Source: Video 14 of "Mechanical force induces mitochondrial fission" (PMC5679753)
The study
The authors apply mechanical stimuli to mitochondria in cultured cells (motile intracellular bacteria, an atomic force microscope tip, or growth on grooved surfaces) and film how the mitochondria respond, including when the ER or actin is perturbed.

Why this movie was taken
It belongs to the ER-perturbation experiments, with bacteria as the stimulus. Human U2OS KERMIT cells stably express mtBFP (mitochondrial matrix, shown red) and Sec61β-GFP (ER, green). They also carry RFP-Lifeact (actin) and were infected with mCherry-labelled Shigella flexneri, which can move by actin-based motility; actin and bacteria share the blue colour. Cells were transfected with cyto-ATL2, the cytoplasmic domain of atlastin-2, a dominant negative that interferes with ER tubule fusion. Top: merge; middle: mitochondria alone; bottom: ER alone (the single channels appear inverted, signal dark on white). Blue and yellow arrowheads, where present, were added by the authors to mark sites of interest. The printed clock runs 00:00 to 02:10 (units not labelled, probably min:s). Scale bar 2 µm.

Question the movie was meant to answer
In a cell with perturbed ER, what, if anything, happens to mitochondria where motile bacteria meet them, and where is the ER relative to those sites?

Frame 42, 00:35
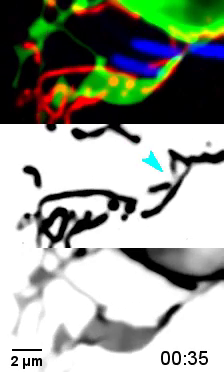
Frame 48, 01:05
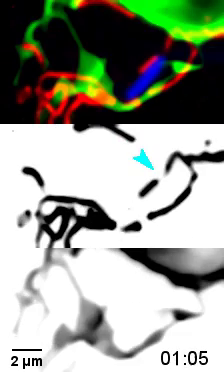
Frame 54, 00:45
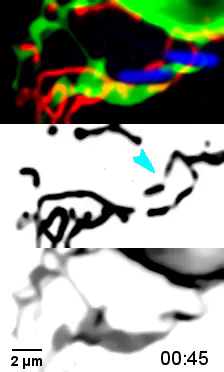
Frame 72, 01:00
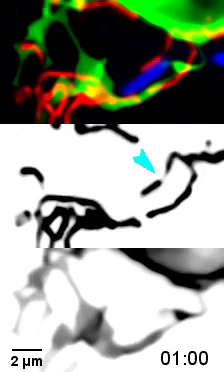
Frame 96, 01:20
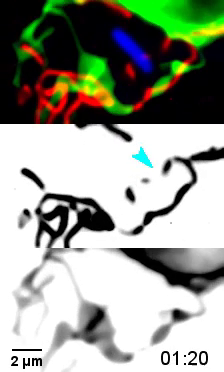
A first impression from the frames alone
A mitochondrion constricted by Shigella in resolvably ER-free cytoplasm parts about a minute later, with no bacterium on the neck. Seen: the matrix thins here at 00:35 as a bacterium pushes through. A faint mtBFP thread persists to 01:05, nearly vanishes while the rod swings past, and returns at 01:25-01:30. It is almost gone at 01:35 and does not come back, while the ends move apart to 02:10. No Sec61β strand is resolved at the site. Known: fission sites are commonly wrapped by ER tubules before Drp1 acts. Inference: force may replace the early ER-dependent narrowing and leave a constriction that fission machinery finishes. Slow rupture of a damaged thread would look the same.

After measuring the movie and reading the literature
Mitochondrion pinched by a bacterium later splits
In one event in one cell with a disrupted endoplasmic reticulum, a mitochondrion squeezed thin by a moving bacterium separates about a minute later, after the bacterium has left and with no reticulum seen at the neck; this is the event the source paper itself shows and interprets.

What could not be tested comes first: this movie images neither DRP1 nor the outer membrane, so the cause and exact moment of the cut are inferred. Everything below rests on one event in one cell.

A bacterium drives into a mitochondrial loop in a cyto-ATL2 cell. One arm thins: its weakest matrix signal falls from 120 at 00:30 to 29 at 00:35. A faint thread remains, fades to about 10 at 01:10-01:20, returns to about 30 at 01:25-01:30, drops to 7 at 01:35 and then to zero while the gap widens to about 2 µm. Empty paths read 0-1 and the neighbouring arm does not dip with the neck. The delay is 60 s, and the rod is nearly 4 µm away at 01:35. These parts of the first reading hold. True images come every 5 s, and one block is misplaced.

Two measurements go against it. The neck lay on a Sec61β band when it formed at 00:35, and ER stayed within 0.33-0.4 µm of the thin stretch until 01:05. A rod was also 0.1 µm from the neck at 01:10, when the matrix faded. The ER display is clipped: a real strand nearby vanishes and returns. Missing signal is therefore weak evidence for a missing tubule.

Delayed cutting by DRP1/MFF at a force-made neck remains the best reading (70%). DRP1 foci precede parting in both Video 4 examples (Fig. 1D); delayed parting appears in four of four Video 2 examples; 50 of 50 struck knockout mitochondria recovered. Against it, DRP1-deficient mitochondria still divided in 10 of 41 AFM attempts, and Video 3 contains a DRP1-independent break. Passive rupture is thus real enough to keep. So is matrix loss over a continuous outer membrane, as in Video 18.

The finding belongs to the source paper. Figure 4D prints this event with mitochondria and ER side by side. The text reports fission 'in areas devoid of ER signal' and delays of one to five minutes, and the Discussion says external force makes the ER dispensable. The nearest independent paper finds ER at 82.4% of tension-driven fissions in COS-7 cells, so the ER's role is still open and this single event cannot settle it. What is left as new, a brief matrix return and ER overlap at onset, is one event at the limit of the display.

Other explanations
(1) Passive rupture of a stretched thread, the later rod swing adding damage: 18%. For: rod 0.1 µm from the neck at 01:10 as matrix fell to 10; ends move apart; 10 of 41 AFM divisions in DRP1-deficient cells; a DRP1-independent break in Video 3. Against: matrix came back at 01:25-01:30; 0 of 50 bacterial impacts divided knockout mitochondria.
(2) Matrix loss with the outer membrane still continuous at 01:35: 10% as the whole story, and not excluded for the timing. For: only a matrix marker; continuous outer membrane over matrix-free necks in Video 18 (text), at high MFF expression and without DRP1. Against: ends about 2 µm apart and not rejoined by 02:10.
(3) ER marked the neck, at onset or below the display floor. Compatible with the best reading or (1), so not in the sum; about 50%. For: overlap at 00:35; ER 0.33-0.4 µm from the thin stretch at 00:45-01:05; a real strand drops out of the display; ER at 82.4% of tension-driven fissions in COS-7. Against: G 0 at the bottleneck from 00:45 to 01:40. The 00:35 overlap is a projection and need not be contact.
(4) Local focus change or processing explains the dip and return: 2% for the parting itself, but not excluded for the dip. Against: uncut arm steady, empty paths at 0-1.

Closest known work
PMC5679753, the source (opened): same event, delay, ER-devoid claim and explanation. Left as new: only the matrix dip/return and the ER overlap at onset, 1 event each.
PMC10998583 (passages opened): nearest independent paper. Same: tension thins mitochondria and DRP1/MFF cut them. Differs: optogenetic pulling in COS-7, and ER crossed 82.4% of fission sites against 37.9% expected.
PMC4574297 (Spire1C) and PMC11245118 (INF2) (not opened, search openings only): the ER/actin constriction model this event is set against.
PMC6286342 (not opened, search opening only): Drp1 alone constricts and severs membrane tubes in vitro.

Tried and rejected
Splice and held frames: present, but they do not create the event. Bottleneck measurement: positive control 120 on the intact tubule at 00:30, negative control 0-1 on empty paths. Whole-field bleaching or defocus: rejected, uncut arm does not dip with the neck. Path-to-ER minima after 01:45 ignored, because the stub seed then sits beside the upper ER mass. ER gap as proven absence: rejected. Searches found no independent report of ER-free Shigella-induced fission; limited to open papers.

